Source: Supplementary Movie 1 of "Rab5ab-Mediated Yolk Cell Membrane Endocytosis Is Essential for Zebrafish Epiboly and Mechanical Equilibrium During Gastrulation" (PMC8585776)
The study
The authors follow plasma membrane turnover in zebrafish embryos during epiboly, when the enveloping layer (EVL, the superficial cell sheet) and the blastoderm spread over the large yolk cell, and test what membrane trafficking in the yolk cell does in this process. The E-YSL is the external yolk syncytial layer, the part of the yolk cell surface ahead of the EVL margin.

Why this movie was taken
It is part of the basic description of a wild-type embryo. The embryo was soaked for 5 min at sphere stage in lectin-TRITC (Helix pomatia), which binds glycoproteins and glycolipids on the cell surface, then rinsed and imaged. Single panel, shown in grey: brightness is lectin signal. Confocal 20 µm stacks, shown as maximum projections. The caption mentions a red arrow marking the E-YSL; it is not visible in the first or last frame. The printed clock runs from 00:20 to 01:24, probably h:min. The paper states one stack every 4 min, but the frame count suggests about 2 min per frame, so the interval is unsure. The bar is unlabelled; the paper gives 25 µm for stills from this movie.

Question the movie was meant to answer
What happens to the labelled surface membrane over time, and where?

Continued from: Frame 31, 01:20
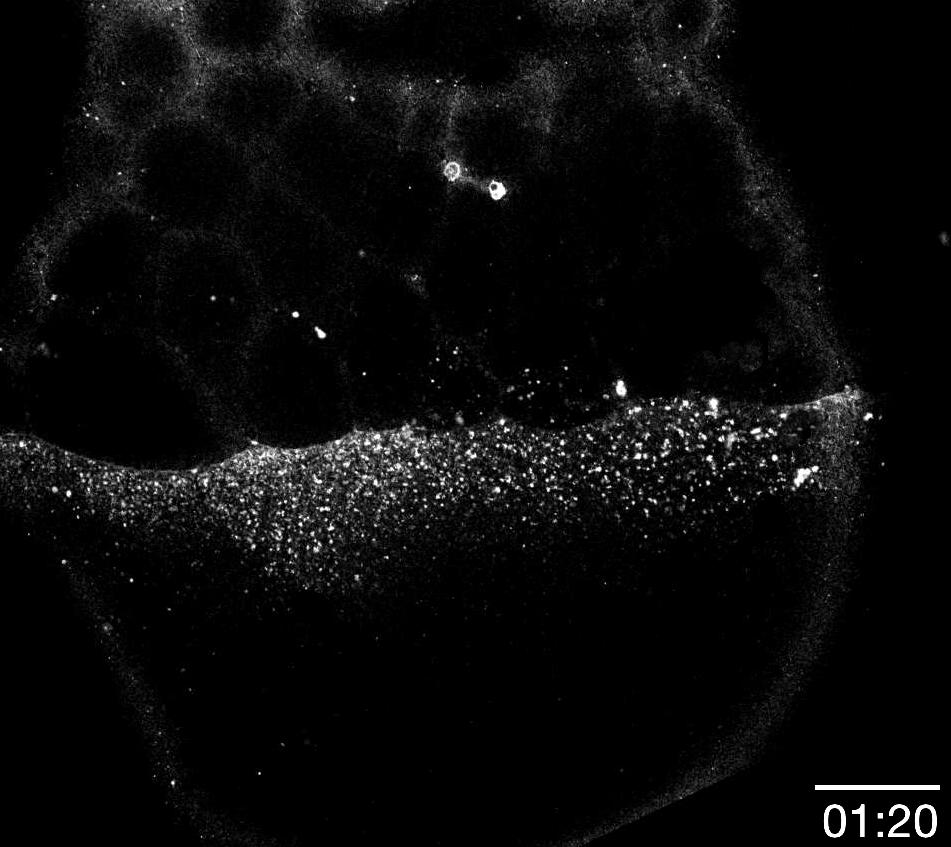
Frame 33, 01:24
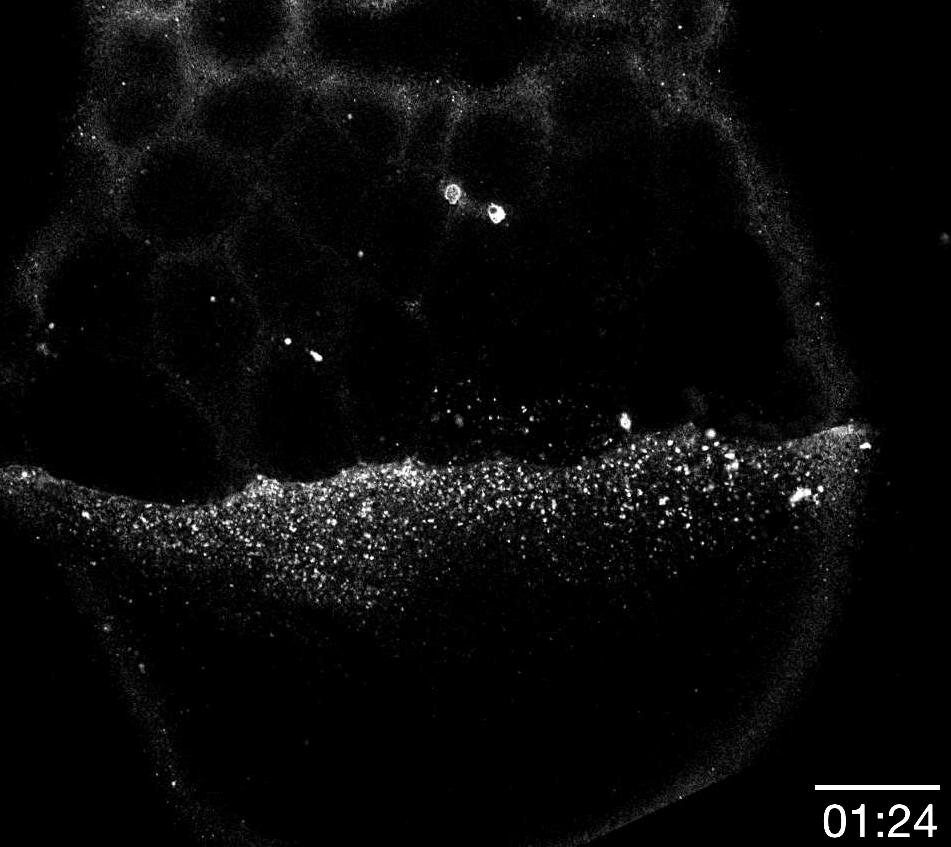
The E-YSL keeps its endosomes crowded ahead of the EVL margin, and epiboly continues at an almost unchanged pace: the margin advances about a quarter of a scale bar while the yolk's outline barely moves. Where the belt is deepest, its vegetal edge moves only about half as far, so it narrows; nearer the lagging clump it narrows more weakly, with sparse fine puncta at its leading side. Compression, probably by cortical contraction, is therefore uneven, and some uptake may continue there.

Landmarks inside the blastoderm move about two-thirds as far as the margin, and the marginal cell behind the margin grows taller along the animal–vegetal axis, which favours stretching of the marginal EVL. Two spots over the blastoderm do not move, although the faint cell outline around one advances. Fixed spots already lay at or near these places when they were bare yolk, so they are probably label stuck outside the cells and say little about deep cells.

Overall, label that began as fine surface grain now lies mostly in E-YSL puncta, supporting local endocytosis of older yolk membrane beside the EVL. The movie cannot show whether that membrane is degraded or recycled, or whether its removal drives epiboly.

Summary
The zebrafish yolk cell appears to take up surface membrane beside the EVL margin as epiboly begins to cover it. At 00:20, lectin lies as a fine grain over the exposed yolk membrane, with a strong line at the blastoderm–yolk border. By 00:34, the E-YSL beside the border forms short ridges, probably wrinkled membrane. These give way to crowded puncta by 00:42, and by 00:50 the puncta are coarser and sometimes ring-like, as expected of endosomes that fuse. They surround rounded dark areas, probably yolk syncytial nuclei, in an E-YSL more than one scale bar deep. By 00:58, the puncta form a dense belt. The margin advances modestly at first, speeds up from about 00:36, and moves steadily from about 00:58 to 01:24, at roughly 1.7 µm/min if the bar is 25 µm. The belt and its dark gaps travel with it. From about 00:58 the belt narrows, first at the sides and after 01:06 in the centre too, ending at roughly half to two-thirds of its width, so the E-YSL is probably compressed as it moves. Contraction of its actomyosin would explain this, but actomyosin is not labelled. Meanwhile, some marginal cells probably divide.

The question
The labelled membrane changes from fine surface grain to discrete puncta, concentrated in the E-YSL just ahead of the EVL margin; the authors' arrows on the closing still point to this belt. The movie answers the "where" clearly: compare 00:20 with 00:58, then follow the belt at 01:14 and 01:24. It answers the "what" partly. Ridges at 00:34, puncta from 00:42 and ring-like forms at 00:50 make local endocytosis the best reading, and bleaching alone cannot produce brighter puncta. The study's dextran movie shows a similar belt of internalised fluid label, weaker in rab5ab morphants, and macropinocytosis is known in this layer (PMC12912265). A depth marker or endosome marker would be needed to prove internalisation here. Loss of the vegetal grain should not be read as uptake. It is early, similar at all distances beyond the margin and stronger than the early fading of the yolk rim, so depth change and bleaching are likelier; in the study's photobleaching movie the membrane ahead of the E-YSL stays in place until the layer reaches it. Degradation, recycling and any driving role in epiboly are not tested.

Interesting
First, the dark, nucleus-like gaps move vegetally with the margin between 00:50 and 01:12, so E-YSL cytoplasm and its endosomes are probably carried along. In the photobleaching movie the surface membrane ahead stays put until the E-YSL reaches it, so cytoplasm may advance beneath nearly stationary membrane while the zone of uptake moves too. I am fairly sure of the transport, less of its share against new uptake. Photoconverting endosomes, or giving a second lectin pulse in another colour, would separate them.

Second, the belt narrows unevenly around the circumference, staying deep in one sector at 01:14 and 01:24. Local differences in contraction or in E-YSL width could explain this. I am fairly sure of the unevenness but not of its cause. Imaging myosin with the lectin, then laser-cutting the cortex in wide and narrow sectors, would test it.

Third, a rounded marginal cell at 00:50 holds about a dozen puncta, far more than its neighbours, and its two presumed daughters keep puncta that later travel with the margin. Daughters may inherit endosomes, or the puncta may lie in yolk beneath them. Confidence is moderate, helped by a marginal cell in the photobleaching movie whose puncta end sharply at its outline. Membrane and nuclear markers with full z-sections would decide.

